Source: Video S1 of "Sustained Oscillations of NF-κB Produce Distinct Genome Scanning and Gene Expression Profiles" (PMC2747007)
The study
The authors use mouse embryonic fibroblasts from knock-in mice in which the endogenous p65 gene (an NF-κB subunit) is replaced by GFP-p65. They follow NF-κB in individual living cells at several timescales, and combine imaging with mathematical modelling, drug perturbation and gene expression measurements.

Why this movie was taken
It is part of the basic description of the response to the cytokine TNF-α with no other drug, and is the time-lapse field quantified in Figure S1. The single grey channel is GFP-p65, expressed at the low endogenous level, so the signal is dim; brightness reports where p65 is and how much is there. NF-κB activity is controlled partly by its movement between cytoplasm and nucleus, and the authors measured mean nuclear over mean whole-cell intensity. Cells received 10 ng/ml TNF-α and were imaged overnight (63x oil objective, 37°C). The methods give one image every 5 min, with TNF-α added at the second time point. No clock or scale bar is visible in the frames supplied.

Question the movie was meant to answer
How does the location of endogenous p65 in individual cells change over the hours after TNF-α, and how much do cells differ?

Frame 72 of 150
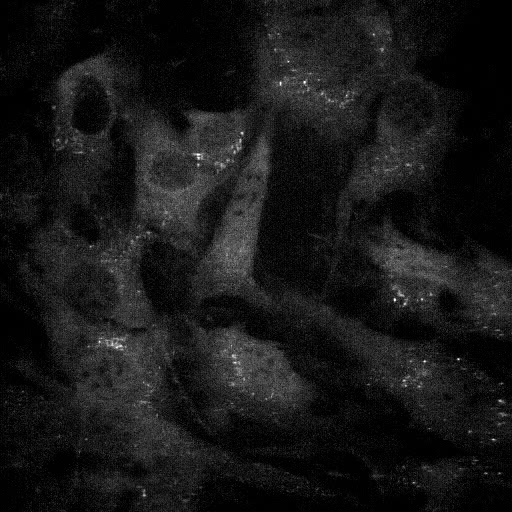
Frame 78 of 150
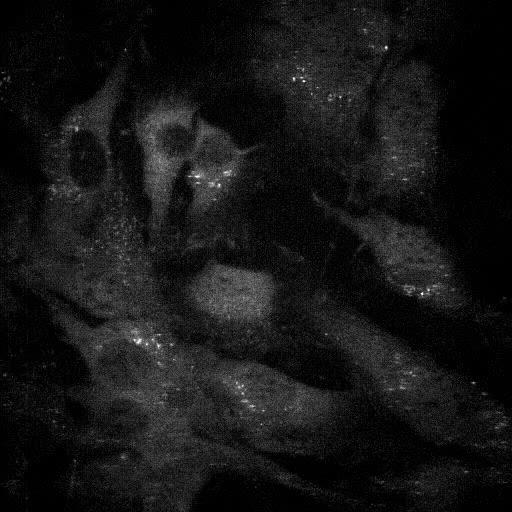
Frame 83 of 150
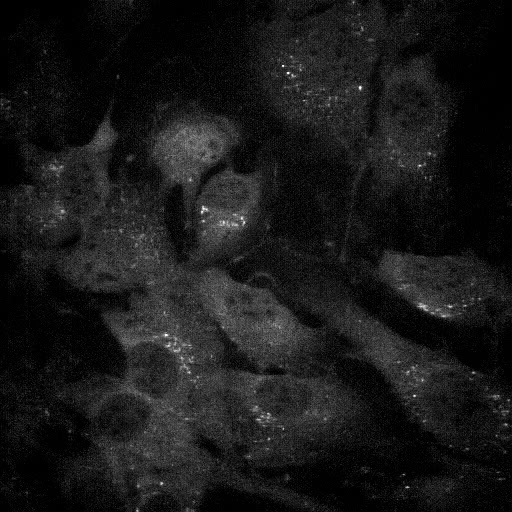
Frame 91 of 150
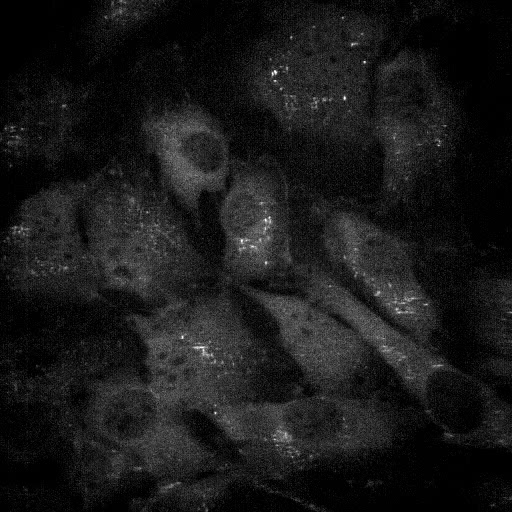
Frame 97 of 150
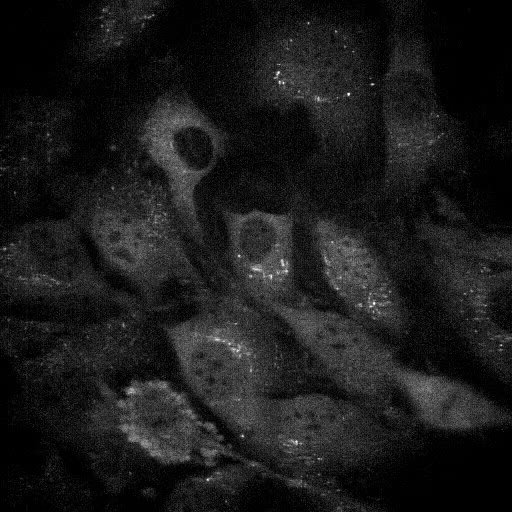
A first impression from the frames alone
One cell leaves deep p65 cycling and stays near nuclear-cytoplasmic equality as it changes from tapered to broad. Seen: the nucleus is sharply p65-poor around frames 74-78 and again at 91-98, with near-equal phases starting near 80 and 101, about 105 min apart. From about 101 to 150 (about 4 h) the sampled frames show mainly nucleoli and no deep trough, only a shallow dip near 117. The tail is lost and the body broadens over the same transition. Inference: one cell may pass from a limit-cycle-like regime to a steady or strongly damped regime, rather than cells having fixed types. The change of shape at the same time raises the possibility that spreading or adhesion state alters import, export or IκBα feedback. The alternative is optical: in a broad or overlapped cell, cytoplasm above and below the nucleus hides the contrast.

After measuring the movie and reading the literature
One cell's p65 swings deepen, then fade
In one TNF-treated fibroblast the protein p65 stayed nearly even between nucleus and cytoplasm for about two and a half hours, then left the nucleus almost completely twice, and then showed only small dips as the cell rounded up; the paper's own graphs already show such uneven traces, and a single optical slice cannot show whether shape had any part in it.

What could not be tested comes first. The movie has one optical plane, no nuclear marker, and the figure that quantifies this field (S1) was not available. The depth of the late dips, and any role of shape, therefore cannot be settled. The account rests on one tracked cell.

In that cell the core description holds. The nucleus was almost empty of p65 around frames 76 and 96 (nuclear/cytoplasmic ratio 0.22, 100 min apart), with a peak of 1.6 between, and after 101 no dip went below 0.66. This survives moving the measuring circles.

Three corrections change the meaning. The cell did not leave a long-standing deep rhythm: at frames 40-71 it already had only shallow dips (mean 0.90), so the deep troughs are an episode between two shallow phases. It did not settle at equality: small dips came at 107-109 and 115-118, and the nucleus ended brighter than the cytoplasm, 1.3-1.8. And it became rounder without clear growth in outlined area.

Is the late shallowness real? Partly. Nucleoli show that the plane cuts the nucleus, and at least three other nuclei in the field are clearly dark late, 0.18-0.35. But nuclear and cytoplasmic brightness, opposed earlier (-0.58 to -0.83), are uncorrelated at 101-134 and positively related after that, and the dip at 108 could be as deep as the earlier ones if all nucleolar light is out of plane. The dip at 117 is less easily explained so.

Shape fits poorly as a cause. The cell was rounded at the frame 85 peak between its two deep troughs; the first shallow dip came before the dome form. Among other cells, one compact neighbour had only shallow dips, one broad neighbour had none below 0.79, and a broad flat cell had a deep trough. That is no consistent rule.

The source paper reports irregular cells in text and plots within-cell changes of depth: one of ten traces in Figure 2A has two mid-course dips and then stays at or above 1. Later work on the same cells finds irregular, infrequent peaks after 6 h, and shape dependence of amplitude is published for breast cells. Video S2's single cell kept deep troughs to 8.5 h (0 of 1 repeats).

My reading: known uneven late cycling, perhaps understated by optics. That this cell's depth varied is seen; a change of regime or control by shape is untested inference.

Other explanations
Probabilities are for the main cause and sum to 1 with the best explanation.
1. Optical filling-in of troughs (20%). For: single plane; nucleolar floor rises from 0.12-0.13 of C in the deep troughs to 0.64 at 108 and 0.59 at 117; after subtracting it the f108 signal (0.10 C) equals that of the deep troughs (0.09-0.10). Against: subtracted signal at 117 is 0.20 and at the early shallow dip (f57) 0.25, so those dips are not as deep; nuclear excess with sharp nucleoli after 138. The floor is blurred and only an upper bound.
2. Shape or adhesion controls depth (5%). For: both deep troughs fall in the tapered form. Against: area has no trend; f85 is rounded (0.90) between the two deep troughs; the dip at 107-109 is already shallow before the dome form; a compact neighbour had only shallow dips (0.59-1.13, 17 frames sampled, 70-104), and a broad flat cell had a deep trough (0.26, f69). For, weakly: a broad left neighbour stayed at 0.79-1.45 in 9 frames sampled, 94-124.
3. Switch from limit cycle to steady state (3%). Against: prior shallow phase, later small dips, rising ratio at the end. Two deep cycles cannot define a regime.
4. A different cell after 101 (4%). Overlays argue against it.

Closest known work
Nearest: PMC4798970 (opened, passages): same GFP-p65 knock-in cells under constant 10 ng/ml TNF-α up to 15 h; damped heterogeneous oscillations, peaks infrequent and irregular beyond 6 h. Same: uneven late cycling. What is left as new: only the coincidence, in one cell, of depth with outline, which is untested.
PMC3942427 (opened, passages): same cells, over 2000; later peaks can match or exceed the first; warns that cytoplasm above and below the nucleus must be minimal.
PMC4380925 (opened, passages): shape, area and contact relate to NF-κB localisation, and cytoskeletal drugs alter oscillation amplitude in MCF10A; population comparisons, not one cell over time.
PMC11524587 (opened, passages): actin and RELA dynamics interdependent in pancreatic cancer cells, mostly non-oscillatory.
PMC3463570 (opened, passages): simulations; larger nuclear:cytoplasmic volume ratio prolongs oscillation, against a larger nucleus causing the fading.
PMC12334592 (opened, little relevant returned). PMC5783698 (abstract only; mode hopping under periodic TNF).

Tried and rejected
One-way switch: rejected by the shallow phase at 40-71. Spreading as larger area: not seen; outlines unreliable after 125. Nucleolar floor as a decisive optical test: failed, because nucleolus/nucleus is 0.58-0.74 even at the first peak when the cytoplasm is dim. The control ratios of a check were replaced: two seeds at frame 43 were misplaced and the refinement chose the darkest spot, which biases low; a check uses fixed, checked positions and gives much the same late values. The automatic dark-nucleus count (0.67, 0.53, 1.03, 1.00 per frame for 31-60, 61-90, 91-120, 121-150) was not checked for gaps and is not used as evidence.

